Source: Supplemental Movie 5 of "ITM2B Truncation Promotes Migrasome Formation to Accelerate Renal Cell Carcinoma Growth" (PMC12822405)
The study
The authors express tagged forms of ITM2B in cultured human renal carcinoma 786-O cells and image them live. As cells migrate they leave thin retraction fibers behind, on which vesicular organelles called migrasomes can form. Cells were plated on fibronectin-coated glass-bottom dishes for 18–24 h before imaging.

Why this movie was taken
It follows two proteins together in living cells. Green is GFP-ITM2B 1-115, an N-terminal fragment of ITM2B. Red is SMS2-mCherry, sphingomyelin synthase 2, which earlier work found in foci on the basal membrane of migrating cells. Yellow or orange means both signals overlap. Single merged panel; no scale bar visible. The printed clock runs from 00:00 to 03:19 over about 200 distinct frames; its units are not printed, and hours:minutes (about 1 min per frame) is inferred. The movie file has only a number as its caption; the match to this experiment comes from the text.

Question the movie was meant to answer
Where are the ITM2B fragment and SMS2, relative to each other and to the cell, as the cell moves?

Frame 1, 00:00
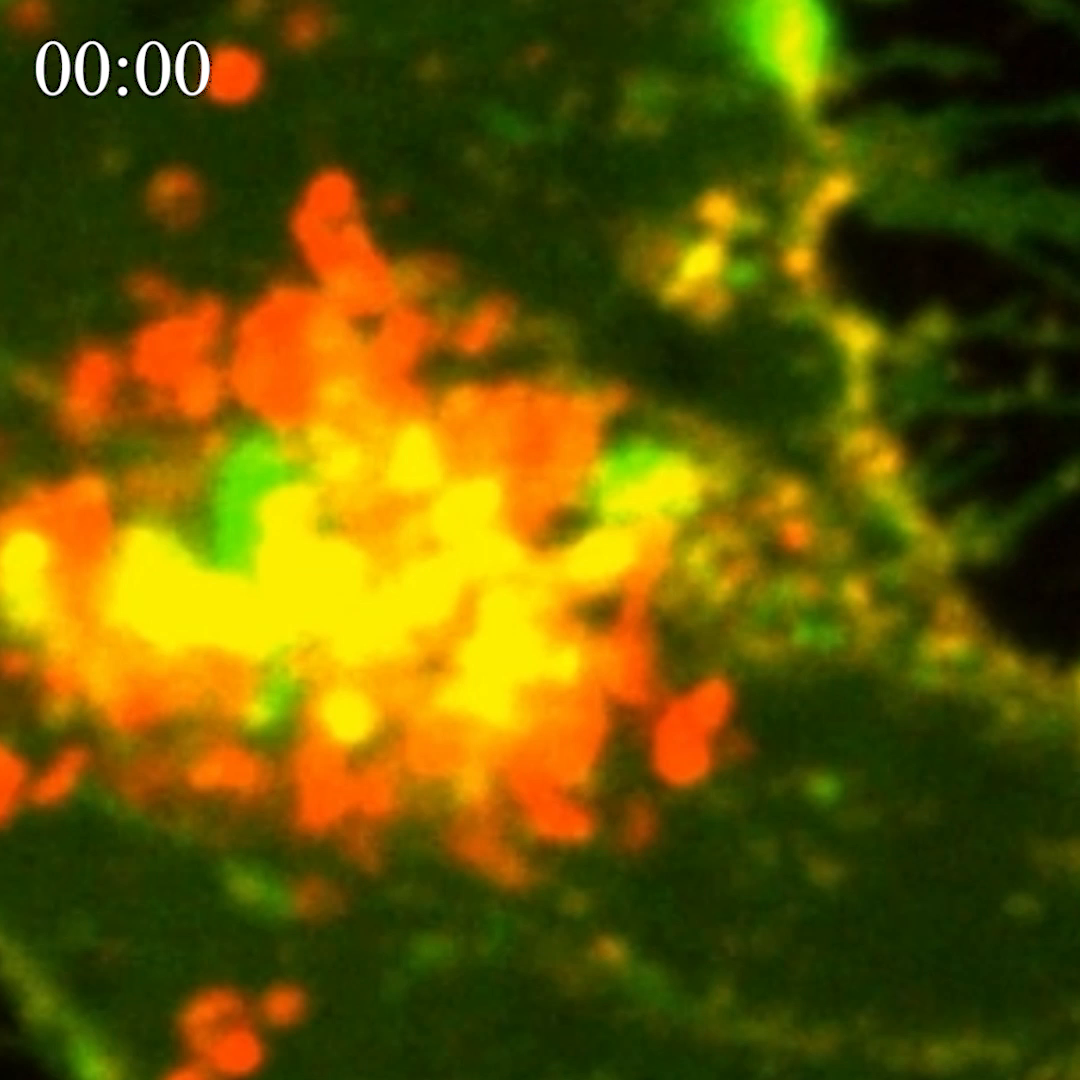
A 786-O carcinoma cell is pictured with most of its two tagged membrane proteins held in internal compartments and a smaller share at its edge. Migrating cells pull retraction fibers from their trailing margin, and migrasomes can swell on them. In earlier work, SMS2, which makes sphingomyelin, assembled into stationary foci on the basal membrane near the leading edge that later become migrasome formation sites on fibers (PMC11473597). ITM2B is a single-pass membrane protein; residues 1–115 should keep the cytosolic tail and membrane anchor but lack most of the lumenal domain. The experiment asks whether this fragment still travels with SMS2 to the cell edge and fibers.

At the start, both proteins share a large central cluster, probably Golgi plus endolysosomal membranes, though saturated signal there could exaggerate the overlap. Around it lie rounded and elongated bodies rich in SMS2 with little ITM2B fragment, perhaps late endosomes or lysosomes, while a few compartments hold mainly the fragment, so sorting is only partly shared. Both proteins also meet in small puncta along the concave margin, where SMS2 is enriched relative to the fragment. Beyond it, thin fibers look fragment-dominated, with a dim SMS2 signal in roughly the proportion seen on the flat cell membrane, so they show no clear exclusion of SMS2. The concave edge and fibers suggest retraction, but one frame cannot show movement, and no fiber swelling is clearly a migrasome yet.

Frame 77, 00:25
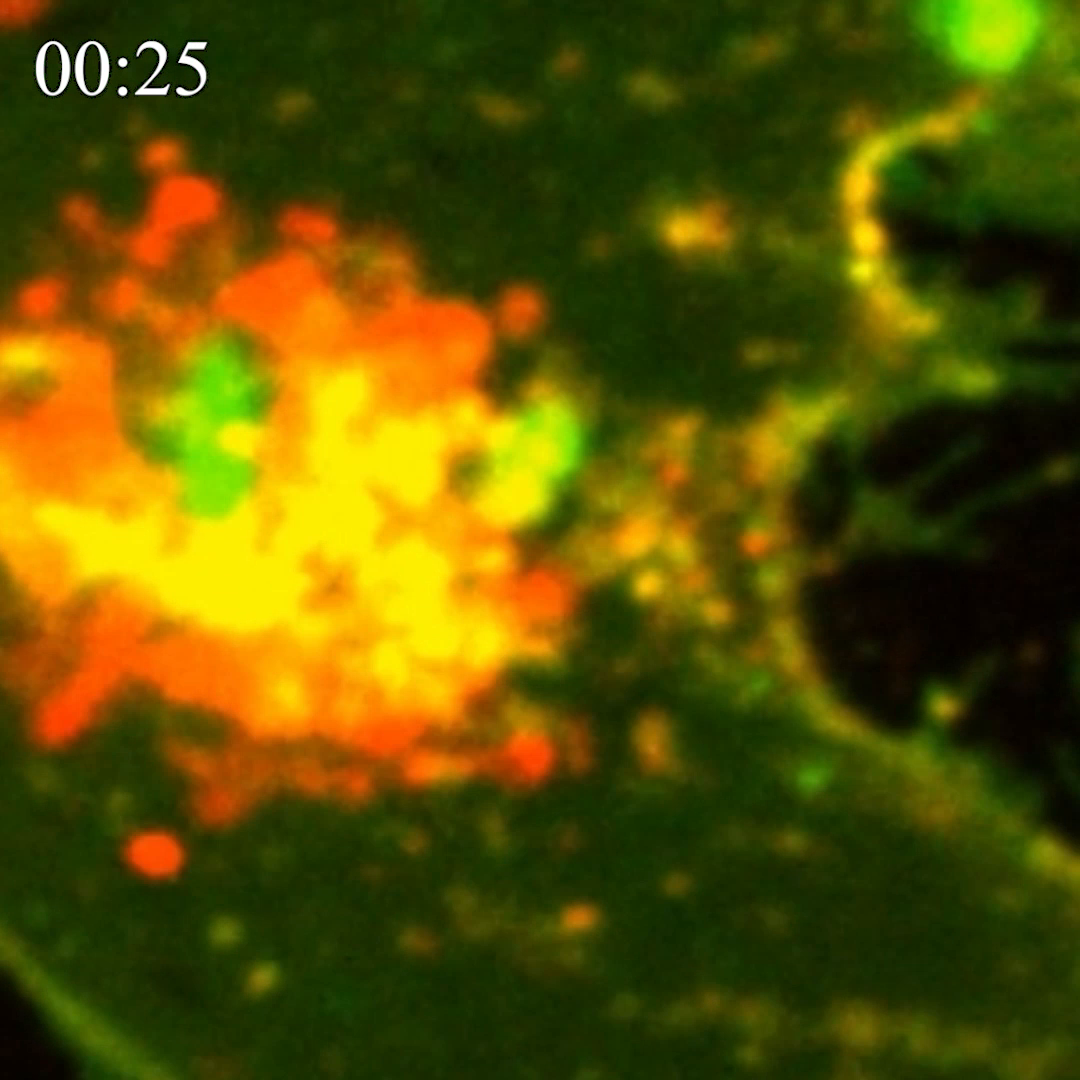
The cell is withdrawing the middle and lower stretches of its concave edge while its upper flank spreads outward, so this side is being remodelled rather than collapsing. This now supports retraction. The inward movement is gradual, and one point holds as a cusp where fibers attach, probably an adhesion that splits the edge into two bays. The main compartment cluster shifts away from the same edge.

A punctum carrying both proteins sat on the lower edge at about 00:04–00:08; a spot at nearly the same place now lies just outside the cell on a fiber. It was probably held by the substrate and is a candidate early migrasome. A second mixed punctum was left on a short fiber around 00:17–00:21 but is no longer distinct, so not every such site persists.

The margin stays enriched in both proteins, while fibers remain mostly ITM2B fragment. The fragment-rich bodies persist inside the cluster among moving SMS2-rich bodies, suggesting the two cargoes are stably sorted rather than freely mixed.

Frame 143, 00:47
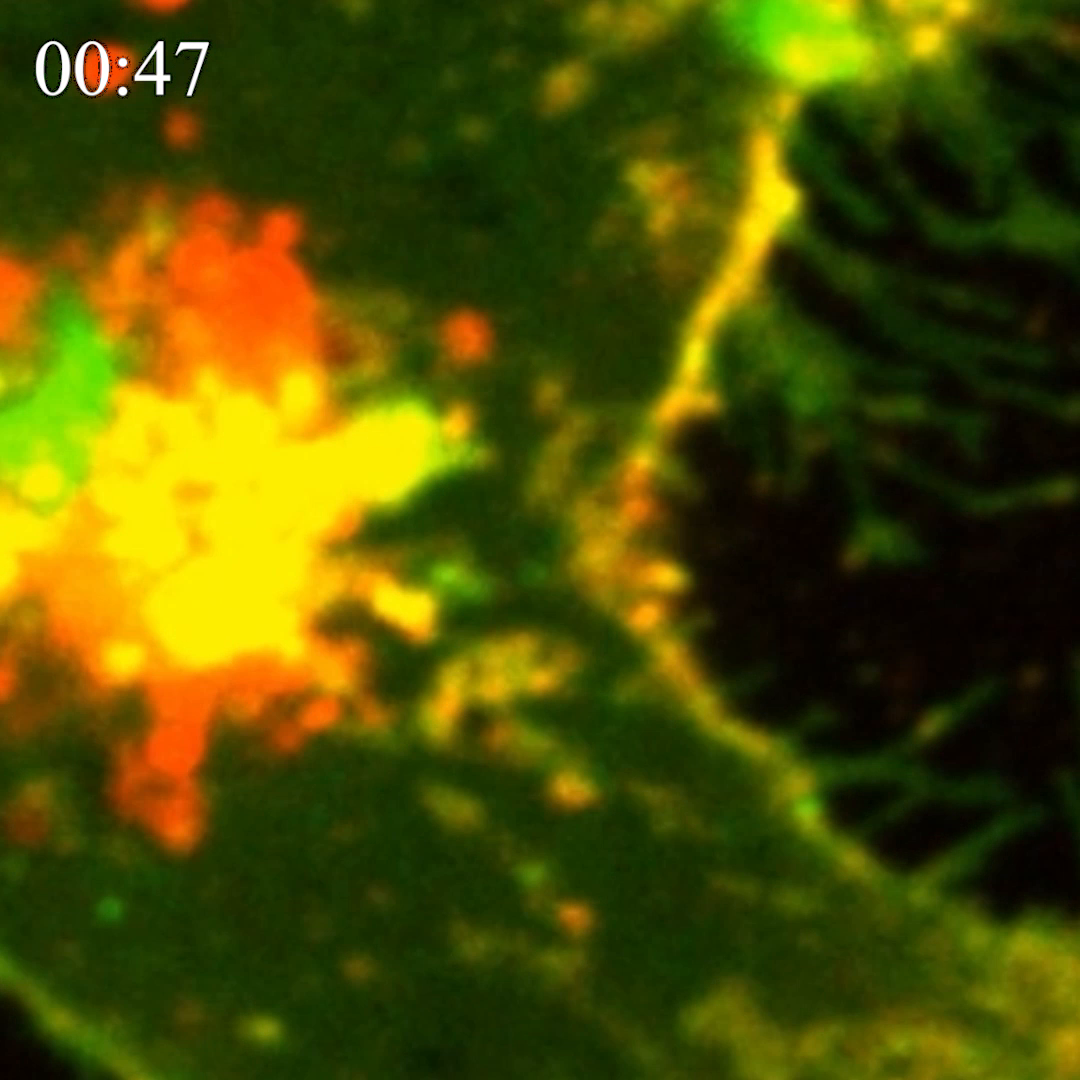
The cell has lost its hold at the cusp, and its two bays have merged into one withdrawing edge. The cusp stood out until about 00:39, then blunted and slid inward within some five minutes, leaving the upper edge nearly straight by 00:47. Probably an adhesion weakened, letting edge tension pull the membrane taut. The upper flank has also reversed its earlier spreading, and where its thin sheet lay, a fan of retraction fibers remains.

Mixed and SMS2-rich puncta crowd against the retreating margin, which stays the membrane richest in SMS2 relative to the fragment, perhaps because foci gather as the edge shortens. The new fibers look fragment-dominated, with only a dim SMS2 signal.

The candidate migrasome does not hold together. From about 00:27 it stretches into two spots along its fiber; the brighter, inner one travels back and rejoins the rim by 00:34, while a dimmer mixed spot stays in place on the fiber. Some shed membrane can therefore be recovered through a fiber while another part remains held by the substrate. A fragment-rich fiber junction also keeps its place, and nothing clearly swells.

The main compartment cluster moves inward too. Its outer fragment-rich body now largely overlaps SMS2, so my "stably sorted" was too strong; fusion, stacking and saturation cannot be distinguished here.

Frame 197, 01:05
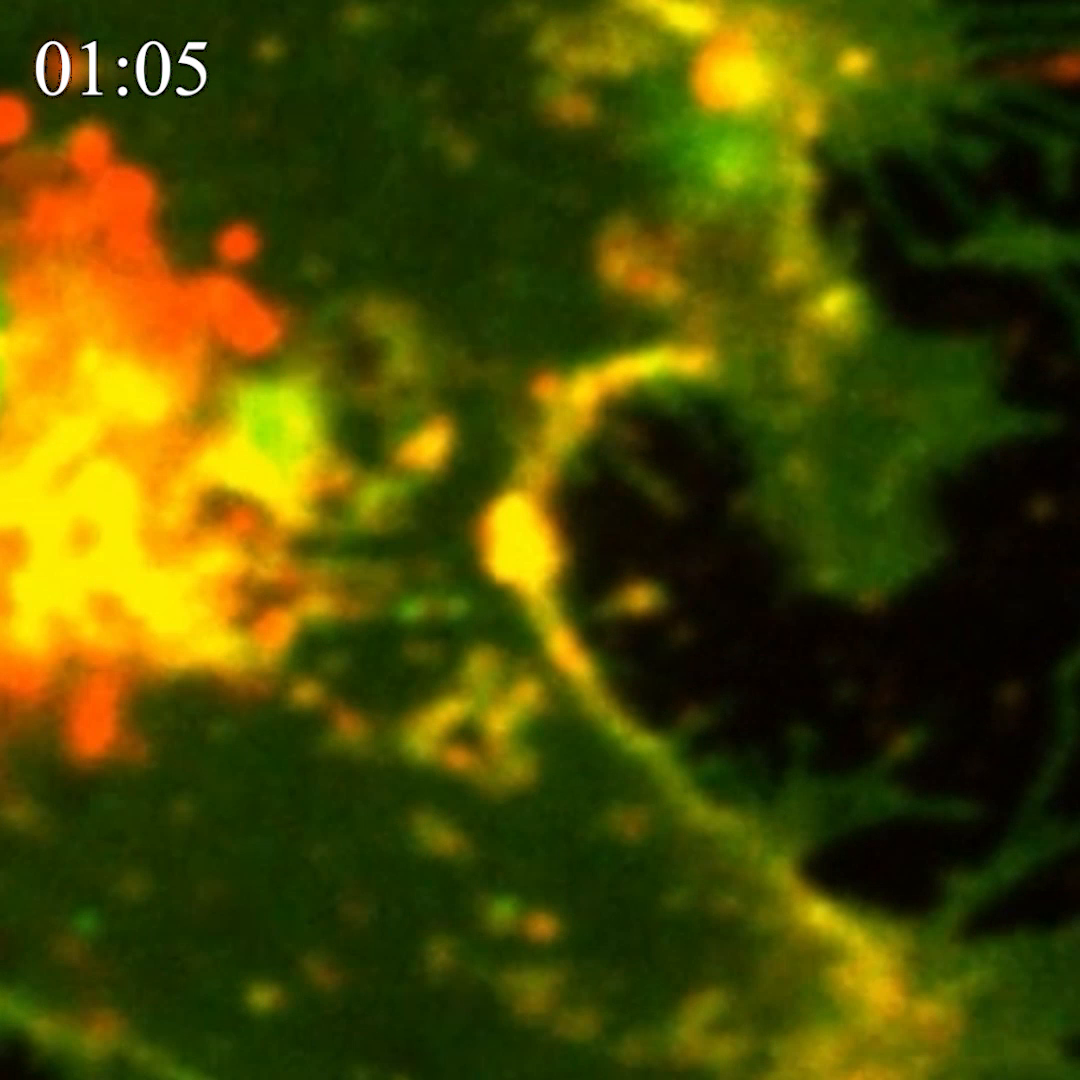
The cell now retracts and protrudes on the same side: its middle edge pulls in to a deep, rounded bay, while from about 00:59 the flank above pushes a thin sheet back over its old retraction fibers. By 01:05 the sheet covers the fragment-rich fiber junction. It is probably an actin-driven lamella using leftover fibers or fibronectin as footing. It holds the two proteins in about the same balance as the flat membrane of the cell body, whereas the retracting rim is enriched in SMS2, so the sheet looks like ordinary plasma membrane rather than membrane depleted of SMS2.

A punctum with both proteins sat on the edge at 00:47, was outside by 00:53 and has stayed put since, a second candidate migrasome that leaves SMS2 behind. Another mixed punctum left outside the upper flank from about 00:53 is covered again by the advancing edge by 01:01, so shedding can be reversed.

Mixed bodies leave the main cluster at about 01:00, are halfway by 01:01 and bridge to the rim at 01:02; by 01:05 they form one large body there. Their travel is outward, but contact with the rim does not show fusion with the plasma membrane.

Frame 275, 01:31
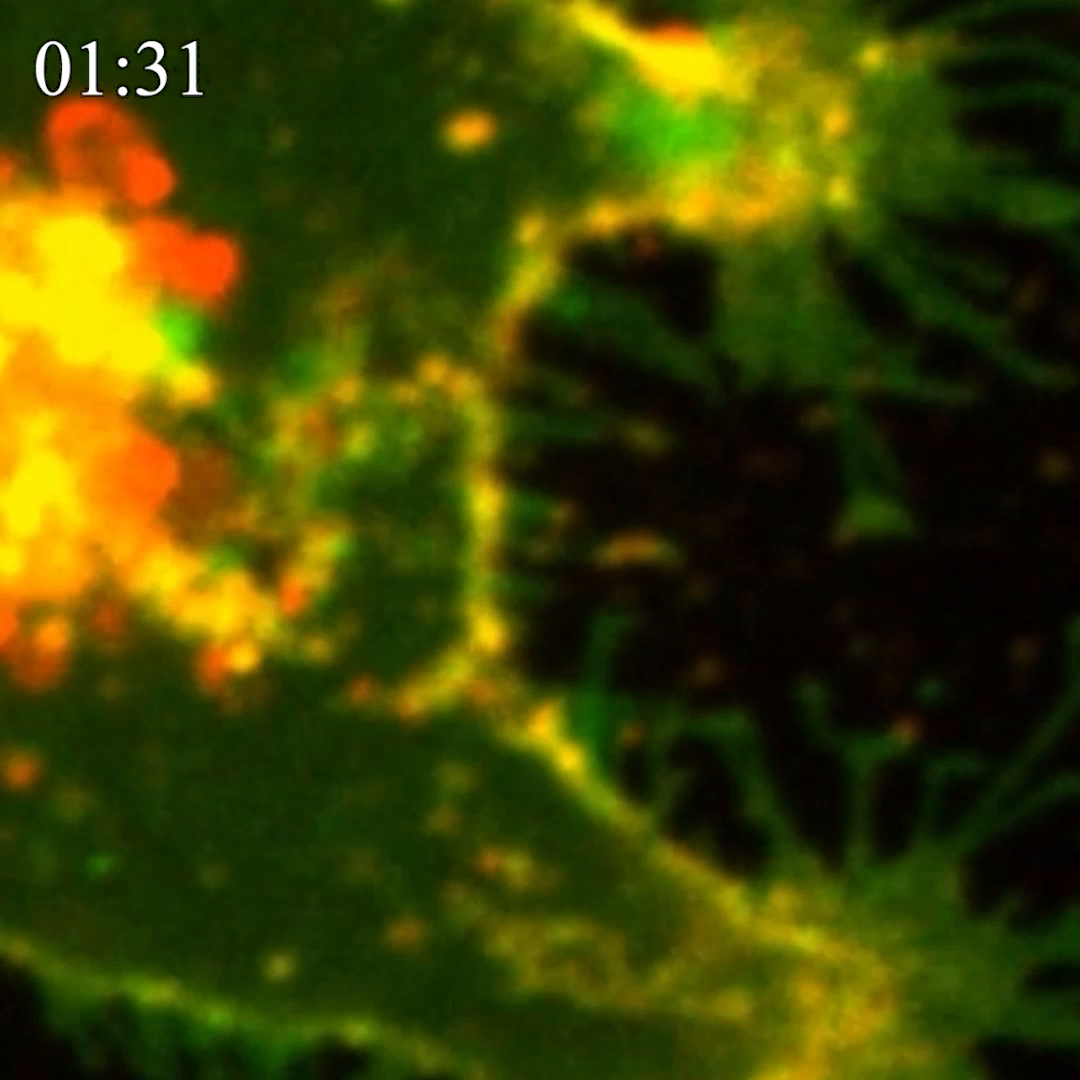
The cell abandons its new protrusion and resumes retracting. By 01:14 the thin sheet has shrunk to a tongue, and by 01:18 the fragment-rich fiber junction is exposed again, so the sheet probably never formed lasting adhesions. The bay then widens into the upper flank and its rim straightens, consistent with tension along the edge. Fresh fibers fan from both flanks and the opposite edge, again mainly carrying ITM2B fragment, while both proteins remain concentrated along the rim.

The second candidate migrasome stays among the other residue, allowing for field drift, but looks elongated rather than swollen, so its identity remains uncertain.

The mixed bodies that had gathered at the rim do not stay. Around 01:08–01:09 a mixed body is seen moving from near the rim back to the main cluster, while the remainder at the rim shrinks. A large SMS2-rich body appears lower on the rim at 01:07 and is gone by 01:10. The rim does not brighten lastingly. Docking followed by return, or movement through the focal plane, fits better than delivery of membrane to the edge.

The fragment-rich body on the outer side of the cluster is recognizable up to about 01:14, becomes hard to separate from its neighbours around 01:17, and a small fragment-rich spot shows there again from about 01:19. Changing overlap of stacked, saturated compartments could produce this.

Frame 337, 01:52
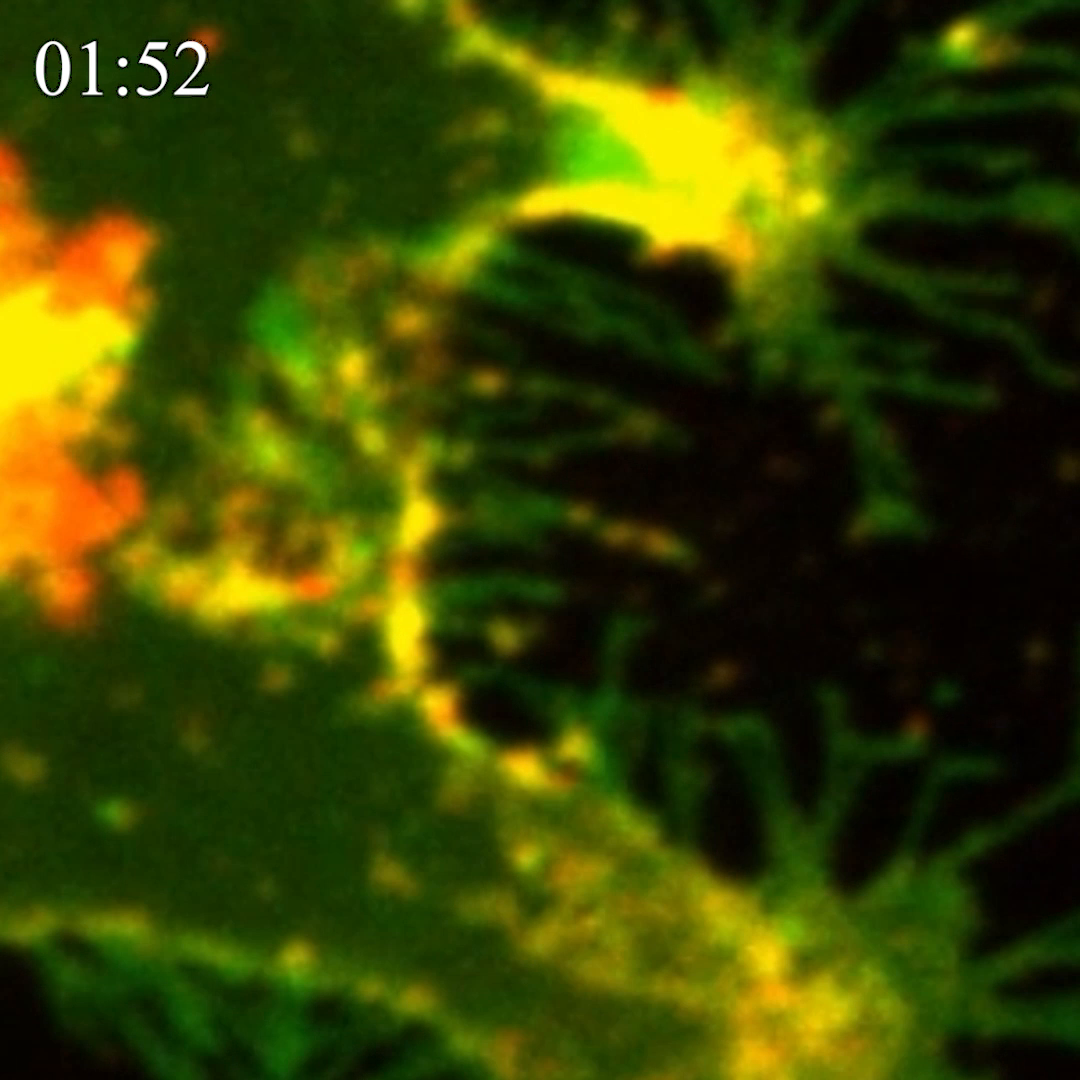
The cell is narrowing by retracting from both sides, and its upper flank is becoming a tethered tail. The bay's rim and the opposite edge both move inward, leaving more fibers rich in ITM2B fragment. As the tail's thin sheet shrinks, both proteins brighten strongly in what remains. Membrane folding or thickening as the sheet contracts could explain this without new recruitment. Fibers radiating from its tip suggest that adhesions still hold it.

The main compartment cluster withdraws farther inward, opening a gap to a network of mixed puncta behind the rim. The lower band of this network follows neither: it holds nearly its place relative to the fibers outside the cell while the cluster leaves it and the rim closes in from the other side. It is therefore more likely to be basal membrane held by the substrate than freely moving peripheral endosomes.

The second candidate migrasome holds its place but is now a beaded streak along a fiber, weakening that identification. By 01:52 another mixed punctum has been left outside the lower rim. Beyond the tail, a bright mixed punctum sits on a fiber but has shifted outward, so it is not simply anchored.

The fragment-rich spot beside the cluster is indistinct from 01:34.

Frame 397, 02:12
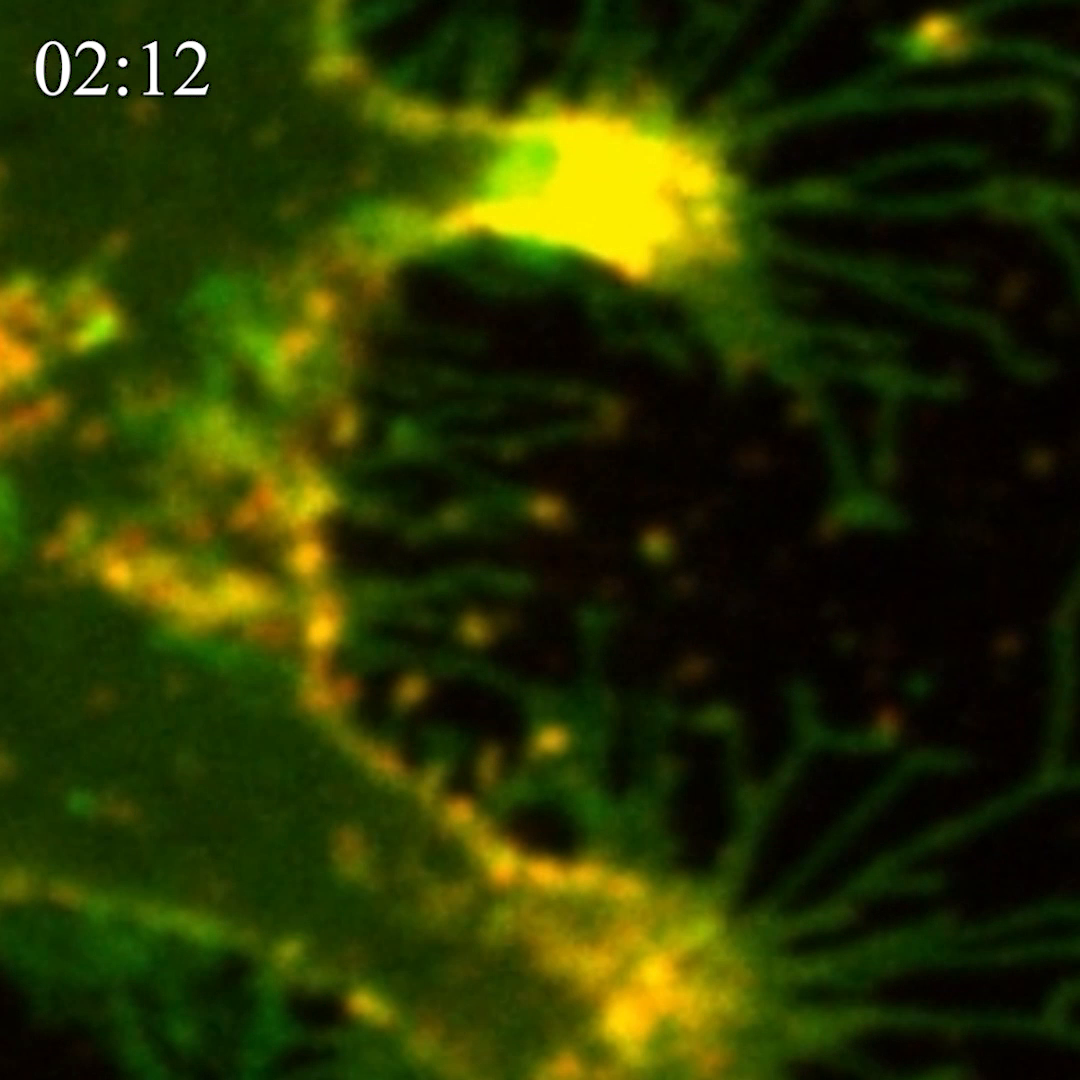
The cell keeps withdrawing from its bay and both flanks, and it leaves discrete puncta carrying both proteins on the substrate. At least two mixed puncta on the lower rim at 01:52 now lie outside it in nearly the same places, allowing for field drift, so the edge retracted past them. The second candidate migrasome, a beaded streak at 01:52, has separated since about 02:00 into two compact puncta. Its fiber may have thinned or broken around vesicles, so my weakening of that identification was premature, though swelling is still not demonstrated.

The flanks condense as their thin sheets retreat, lengthening fiber fans rich in ITM2B fragment. The shed puncta are about three times richer in SMS2 relative to the fragment than the fibers between them, so SMS2 is concentrated at spots. The fibers' dim SMS2-channel signal could be a little SMS2 or spill-over from the fragment's tag. The lower rim buckles inward into a bright angle by 02:05, then relaxes into a beaded edge.

Most of the main cluster leaves view, its last large SMS2-rich body disappearing after 02:08; inward travel or a focus shift could explain this. Mixed compartments remain deeper inside the cell. The network behind the rim still holds its place as the rim reaches it, supporting its being separate from the cluster.

